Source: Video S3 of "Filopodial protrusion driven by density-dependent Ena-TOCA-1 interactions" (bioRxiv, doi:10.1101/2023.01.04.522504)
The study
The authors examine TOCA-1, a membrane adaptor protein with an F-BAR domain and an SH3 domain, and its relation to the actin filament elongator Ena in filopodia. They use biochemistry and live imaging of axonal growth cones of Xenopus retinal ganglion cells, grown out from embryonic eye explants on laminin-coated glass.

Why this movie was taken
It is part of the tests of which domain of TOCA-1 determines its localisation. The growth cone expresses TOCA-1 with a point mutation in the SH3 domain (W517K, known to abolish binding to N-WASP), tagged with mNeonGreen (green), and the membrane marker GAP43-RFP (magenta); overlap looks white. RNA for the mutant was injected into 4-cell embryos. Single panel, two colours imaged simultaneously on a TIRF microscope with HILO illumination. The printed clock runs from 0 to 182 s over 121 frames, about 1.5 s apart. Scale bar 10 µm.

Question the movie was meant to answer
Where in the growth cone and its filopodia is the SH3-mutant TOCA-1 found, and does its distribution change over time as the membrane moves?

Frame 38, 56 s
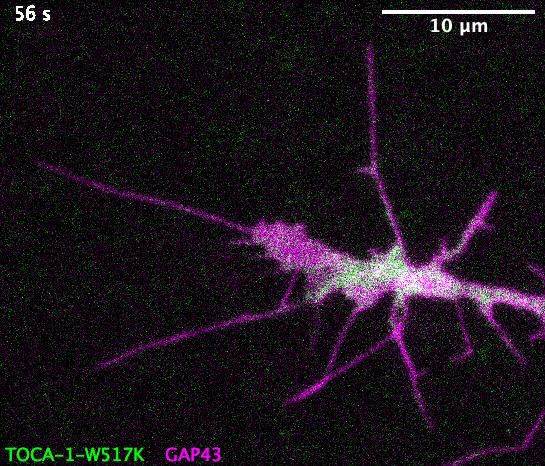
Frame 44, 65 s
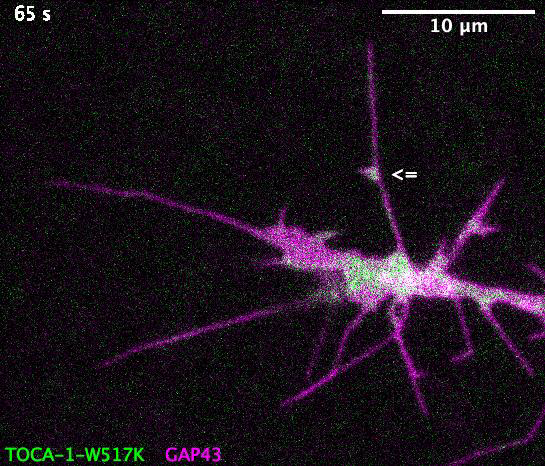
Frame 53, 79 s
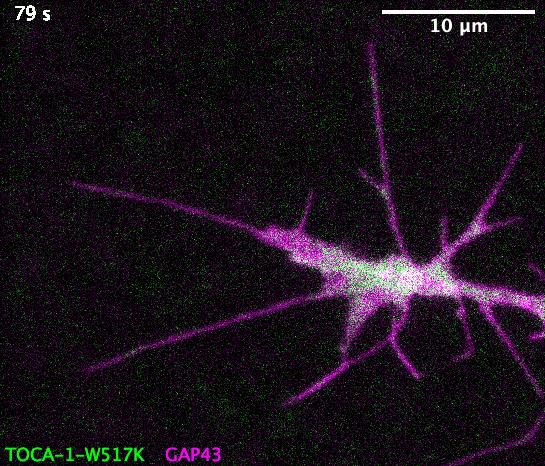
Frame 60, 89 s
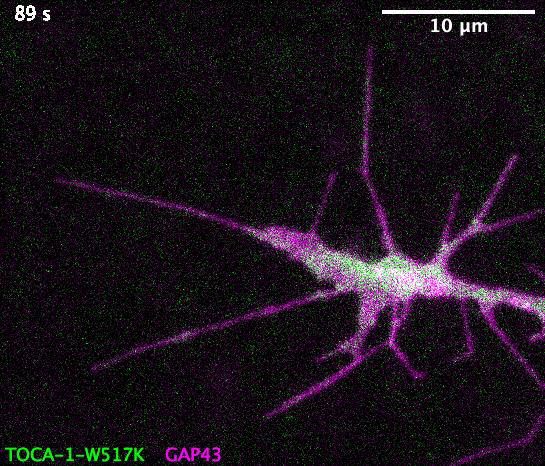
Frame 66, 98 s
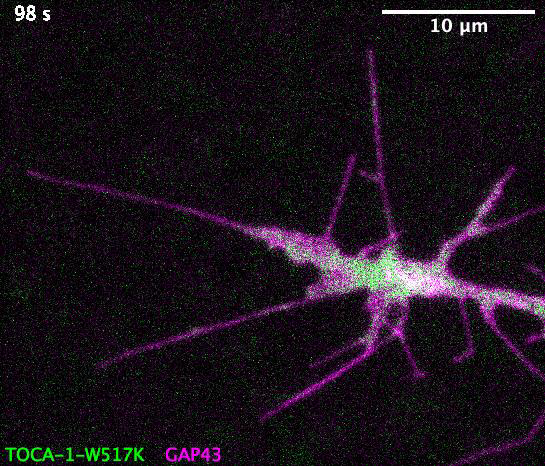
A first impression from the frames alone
One place on the substrate repeatedly nucleates, stretches and re-zips a side twig. Seen: the kink returns to nearly the same place through much of the movie. A web or twig forms (57-65 s), its base slides rearward at about 6 µm/min while its tip hardly moves, and the shaft snaps onto that tip by 86 s. A new stub appears at 91-92 s and the shaft snaps again by 107 s. A spur reappears there by about 161-165 s, but this one grows outward. Inference: a point adhesion holds a membrane tether while retrograde flow pulls the branch base back; stored tension is released by zippering, which re-anchors the shaft sideways. The last spur suggests the same site can also seed a true growing twig.

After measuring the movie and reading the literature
A fixed spot twice recaptures a sliding filopodium
In one nerve growth cone, a thin projection twice slid away from a fixed spot beside it, drawing out a side thread, and twice jumped back onto that spot within 1.5 seconds; about a minute later a side branch grew out from nearly the same place.

What is not tested comes first. Neither adhesion nor actin is labelled in this movie, and nothing was blocked or cut, so adhesion, retrograde flow and tension are inferences. The one pinning test I could run, the jitter of the parked shaft, showed no clear minimum at the spot.

What is seen is clear. On one filopodium of one growth cone, the end of a small side twig stays at one place to within about 0.08 µm in the 51 measurable frames of 9-71, with a slow creep of about 0.15 µm. Twice (64-85 s and 93-106 s) the shaft straightens away from that place and the junction slides towards the cell body at 5-7 µm/min, drawing the twig to 2.9 and 1.9 µm. Both times the shaft then returns within a single 1.5 s interval, by 1.40 and 1.35 µm; the next largest step in the movie is 0.53 µm. It lands with its edge on the old twig end. From about 162 s one spur starts there and its tip grows outwards at about 4.9 µm/min.

Two full events, not a regular cycle. A twig in frame 1 shortens without a long slide and its tip lies about 0.5 µm off the spot. Excursions up to 61 s return gradually, and nothing happens for 50 s after the second snap. 'Repeatedly nucleates' is therefore too strong: the two long twigs are threads left by a departing shaft, and only one spur grew.

The best reading is a point contact beside the shaft that lets go of it and recaptures it. The shorter outline after each snap (by 2.6 and 1.5 µm) and the acute junction angles before it (40-53 degrees) fit a return driven by tension. Against a strongly loaded tether, the shaft is almost straight before each snap. A Y-branch with its own actin remains a real rival.

The event was absent from the one other movie that could test it: the Y-shaped filopodium in Video S1 holds its junction within about 4 px.

The authors mark this site with an arrow and report mutant TOCA-1 at swollen, curved membrane; green was raised in the first event and near the last spur, but not in the second. They do not describe the mechanics in the passages and panels I read. The nearest opened paper, on myosin-X filopodia, already has mid-shaft bends holding integrin and vinculin from which growth restarts. What is left as new is the sliding thread and fast recapture, in two events on one filopodium.

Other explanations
(1) Ordinary Y-branch with its own actin and tip adhesion whose crotch zips and unzips (about 25%): not excluded without actin; the last outgrowth favours some actin at the site.
(2) Twig retraction plus an independent sideways sweep of the shaft (about 8%): the tip does not retract before either snap and both landings are at the same place in one interval.
(3) What the point is (integrin contact, laminin clump, unlabelled debris): cannot tell.
(4) Drift, focus, splicing (under 2%): no repeated frames; the spot holds while the shaft moves 1.4 µm.
(5) Zippering with a second filopodium, as in the lower pair at 41-45 s: no second filopodium runs through the spot; the neighbour in frames 60-71 is separate.
Also relevant: a second strand near the base of the same filopodium slides down it at 93-99 s (frames 62-66, by eye, not measured), so rearward sliding of junctions does not require this spot.

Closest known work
Nearest, opened: PMC5651867, myosin-X filopodia bend midway with vinculin, integrin-beta1 and Arp2/3 at the bend, and extend again from there in a new direction. Same: bend as adhesion site and restart point. Left as new here: side thread with a sliding junction and a sub-1.5 s return to the same point, seen twice in one neuronal filopodium.
PMC5478281 (opened): axon shafts zipper and unzipper; vertices move about 1 µm/min under adhesion and tension. Same: mobile Y vertex. Differs: axon-axon contacts, slower.
PMC9068697 (opened): growth-cone filopodia kink and bend at cofilin-rich regions near the base; no fixed substrate point in the passages read.
PMC2910478 (opened): filopodia move laterally and merge; notes focal complexes may anchor them.
Abstracts only: PMC4167701, PMC11900186, PMC4381785.

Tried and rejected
A ray-fit twig finder gave false twigs where none existed; replaced. Bend angles for frames 79-89 are shaft-tracking errors and not used. Distal-tip tracking failed in several frames, so not used as a drift control. Jitter of the parked shaft as proof of pinning: in 72-110 it is about 40-105 nm down to y=185 and rises to about 335 nm lower down; in 89-121 the minimum is near y=190; no clear minimum at the spot, so inconclusive. Green enrichment in every event: rejected, stretch 2 shows none above reference. Frame-1 twig as a third cycle: rejected, tip 0.5 µm off and no long slide. 'Mobile junctions are common in this cell': withdrawn, not counted, and the lower Y junction largely stays put.

